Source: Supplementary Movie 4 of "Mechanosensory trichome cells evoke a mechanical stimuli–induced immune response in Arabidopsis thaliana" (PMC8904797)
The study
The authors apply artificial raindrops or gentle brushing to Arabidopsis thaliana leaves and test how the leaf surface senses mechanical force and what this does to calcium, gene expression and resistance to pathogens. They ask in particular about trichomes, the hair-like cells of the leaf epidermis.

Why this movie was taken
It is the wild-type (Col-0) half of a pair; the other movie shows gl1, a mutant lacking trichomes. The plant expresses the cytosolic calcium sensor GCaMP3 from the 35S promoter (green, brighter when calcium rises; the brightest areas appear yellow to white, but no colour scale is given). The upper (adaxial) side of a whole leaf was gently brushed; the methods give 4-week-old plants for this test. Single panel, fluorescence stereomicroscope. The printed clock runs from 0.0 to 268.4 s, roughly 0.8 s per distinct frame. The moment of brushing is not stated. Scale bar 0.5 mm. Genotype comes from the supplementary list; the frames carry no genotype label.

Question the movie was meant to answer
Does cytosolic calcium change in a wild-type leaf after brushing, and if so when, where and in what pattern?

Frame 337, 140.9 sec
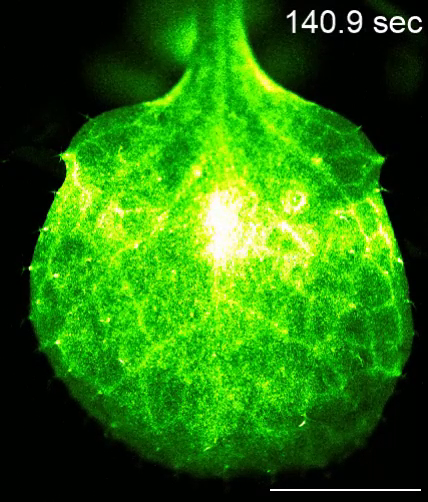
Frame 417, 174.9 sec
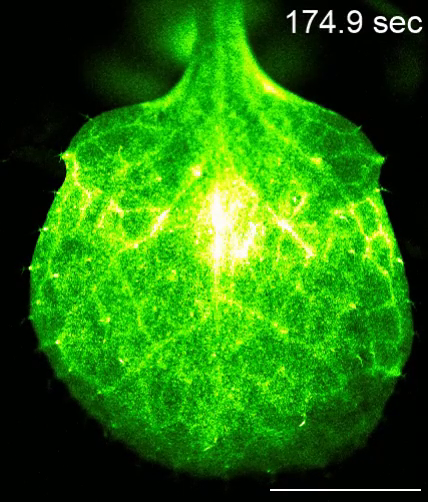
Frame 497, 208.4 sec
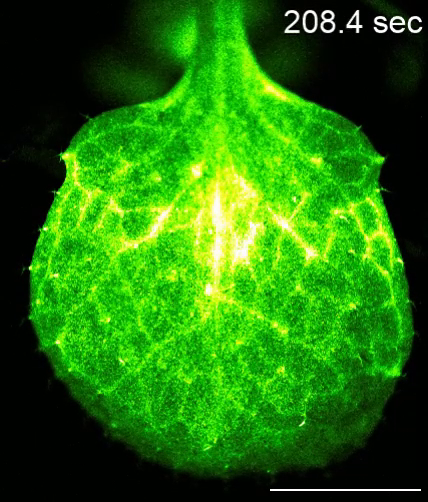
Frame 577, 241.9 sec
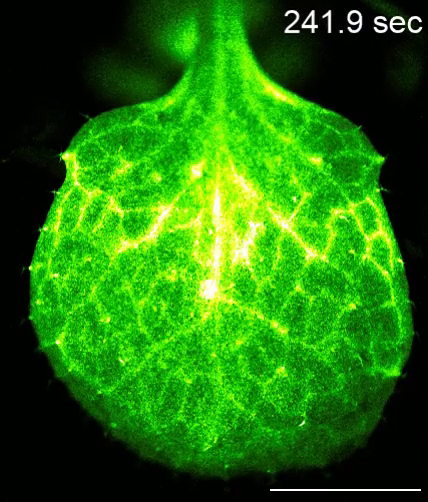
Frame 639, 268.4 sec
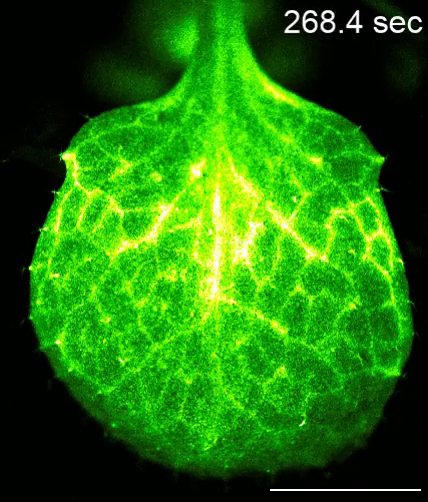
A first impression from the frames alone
A delayed calcium source appears about 170 s after brushing, mirrored across the midrib from an earlier strong ring. Seen: a compact GCaMP3 spot is faint at 198 s and bright by 206.8 s. It roughly doubles in diameter by about 230 s, then turns grainy by 260-268 s. No early presumed trichome patch sits exactly there; the nearest early points lie a few spot-widths tipward. New relative to the notes: it lies at nearly the same base-to-tip level as the strong ring on the other flank of the midrib (visible 40.7 to about 106 s), and the midrib strip nearest it was bright beforehand. Inference: cells on the far flank may have been triggered late by a slow messenger crossing the midrib, by the vein itself, or by slowly building turgor or strain. Spontaneous activity is equally possible from one event. Spread and clearing resemble the touch-evoked patches, so the cells may be running a self-limiting programme that does not need ongoing contact.

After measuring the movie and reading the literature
A calcium spot ignites minutes after leaf brushing
In one brushed leaf, a single small spot beside the main vein lit up with calcium about 160 seconds after the touch and spread; nothing shows that a signal crossed the vein, and whether the brushing caused it is untested.

First, what cannot be tested: there is one such event in one leaf, and no unbrushed movie, so whether brushing caused it is unknown.

The late spot itself is real. After more than two minutes of flat signal, a point beside the midrib, at a lateral-vein junction, began to rise at about 192 s, roughly 160 s after the brush passed. It neared display saturation within about 20 s, grew from about 6 to 20 px across by 250 s, then dimmed from the centre outwards. The leaf does not move and nothing visibly touches it. Among new local rises later than 80 s after brushing it is the strongest in this leaf.

The reader's reading, a source mirrored across the vein and triggered by the opposite ring, is not supported. The ring is at the same level but twice as far from the midrib, and many brushed patches surround the spot, so one alignment means little (inference). Kymographs show the ring fading in place, the tissue between staying level, and the spot starting from its own centre. A calcium-silent messenger cannot be excluded. A signal down the midrib is somewhat more plausible, since the vein just above was bright and slowly rising.

The site was probably not untouched. One of 878 tiny flashes left by the brush lay 1.2 px from the later origin and faded soon after. This is weak evidence: density alone gives such a match 6% of the time, the flash was not unusually bright, and no other flash led to a strong late rise.

Late local rises occur elsewhere, but not in the same form. In the brushed wild-type leaf of Movie 1, 1 of 135 early patch maxima, beside a visible trichome, fired, decayed, and rose again more strongly about 190 s after brushing. In hairless gl1 a contact point faded then climbed slowly, barely spreading, and it was not exceptional for that leaf. None is mirrored across a midrib. Delayed ignition or relapse of brushed cells is my preferred cause, at about 45%; spontaneous or light-induced activity is next.

The paper prints the spot, unmarked, in the 180 s panel of Fig. 5a and does not discuss it in the passages read. Published work has slowing radial waves after touch and secondary waves leaving veins, secondary rises after aphid feeding and transients in untreated leaves, and lasting vein signals after trichome touch. What remains new is one unremarked late source. The useful test is to count late foci in many brushed and unbrushed leaves and ask whether they fall on earlier contact points.

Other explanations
(a) Spontaneous or microscope-light transient unrelated to brushing (about 25%). For: one event; large transients occur in untreated leaves and are attributed to microscopy stress. Against: weak; a related event follows brushing in Movie 1. The roughly 30 s before brushing is too short for a background rate. (b) Signal along the midrib from the bright basal zone (about 18%). For: vein junction; midrib just basal is bright and creeps up, 517 at 151 s to 555 at 202 s, i.e. also before onset; three weak late rises (84-92 units against 366) occur elsewhere, on the left of the blade where the difference map shows streaks that look like a lateral vein. Against: on the spot's flank, tissue just basal (y=275-280) stays at 376-420 until the spot spreads. Slow vascular transport is not excluded. (c) Messenger crossing the midrib from the opposite ring (about 7%). For: same level, 22-24 px. Against: row kymograph shows no front; the ring fades by about 120-150 s and the strip between does not rise before onset. The same kymograph resolves the ring's own spread, so a bright front would show; a calcium-silent ligand would not. (d) Late touch, debris, insect, focus or drift (about 5%): no object or movement seen, drift 0.1 px or less; a tiny contact is not fully excluded.

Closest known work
Nearest, PMC9586480 (opened, passages): wound and touch give radial waves that slow with time, and systemic stimuli give secondary distal waves leaving veins in non-wounded leaves. Same: radial local wave, possible vein link. Differs: no delayed point source within the touched leaf in passages read. PMC5614317 (opened, passages): aphid feeding gives local GCaMP3 rises with secondary increases in some experiments, and untreated leaves can show large transients; same late second rise, different stimulus. PMC10511701 (opened, passages): touched trichomes raise calcium in base cells, near an untouched neighbouring trichome and in the main vein, still elevated after 120 s; no late ignition in passages read. PMC8904797 (opened, source): the same spot is printed in Fig. 5a without comment. Not opened: PMC12054841, PMC12411437. Left as new: only the description of one late source about 160 s after brushing at a point with no early trichome-type patch.

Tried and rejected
Kymographs across and along the midrib for an advancing front: none reaching the spot. Early-patch map for a hidden trichome patch: none at the site, but blade trichomes are not visible as hairs in this leaf, so a small trichome is not excluded. Late rise at the 878 early specks: 8 exceed 80 units; 5 are the spot itself and its own spread, 3 are weak (84-92) and lie elsewhere. Second-rise scan of Movie 1, 135 early maxima: the largest score (y60, x725) is at the region border and was rejected; y500, x537 and y378, x574 rise gradually and earlier. Movies 2 and 3: moving ring or diffuse late brightening (175-190 s in Movie 3), no isolated ignition. Ring-front fit was unreliable after about 90 s and not used. Micrometres avoided: the printed 0.5 mm bar is 151 px, implying a leaf about 1.3 mm wide, implausibly small for 4-week-old plants. Tests that could not be run: unbrushed leaves, replicate leaves, cell identity.

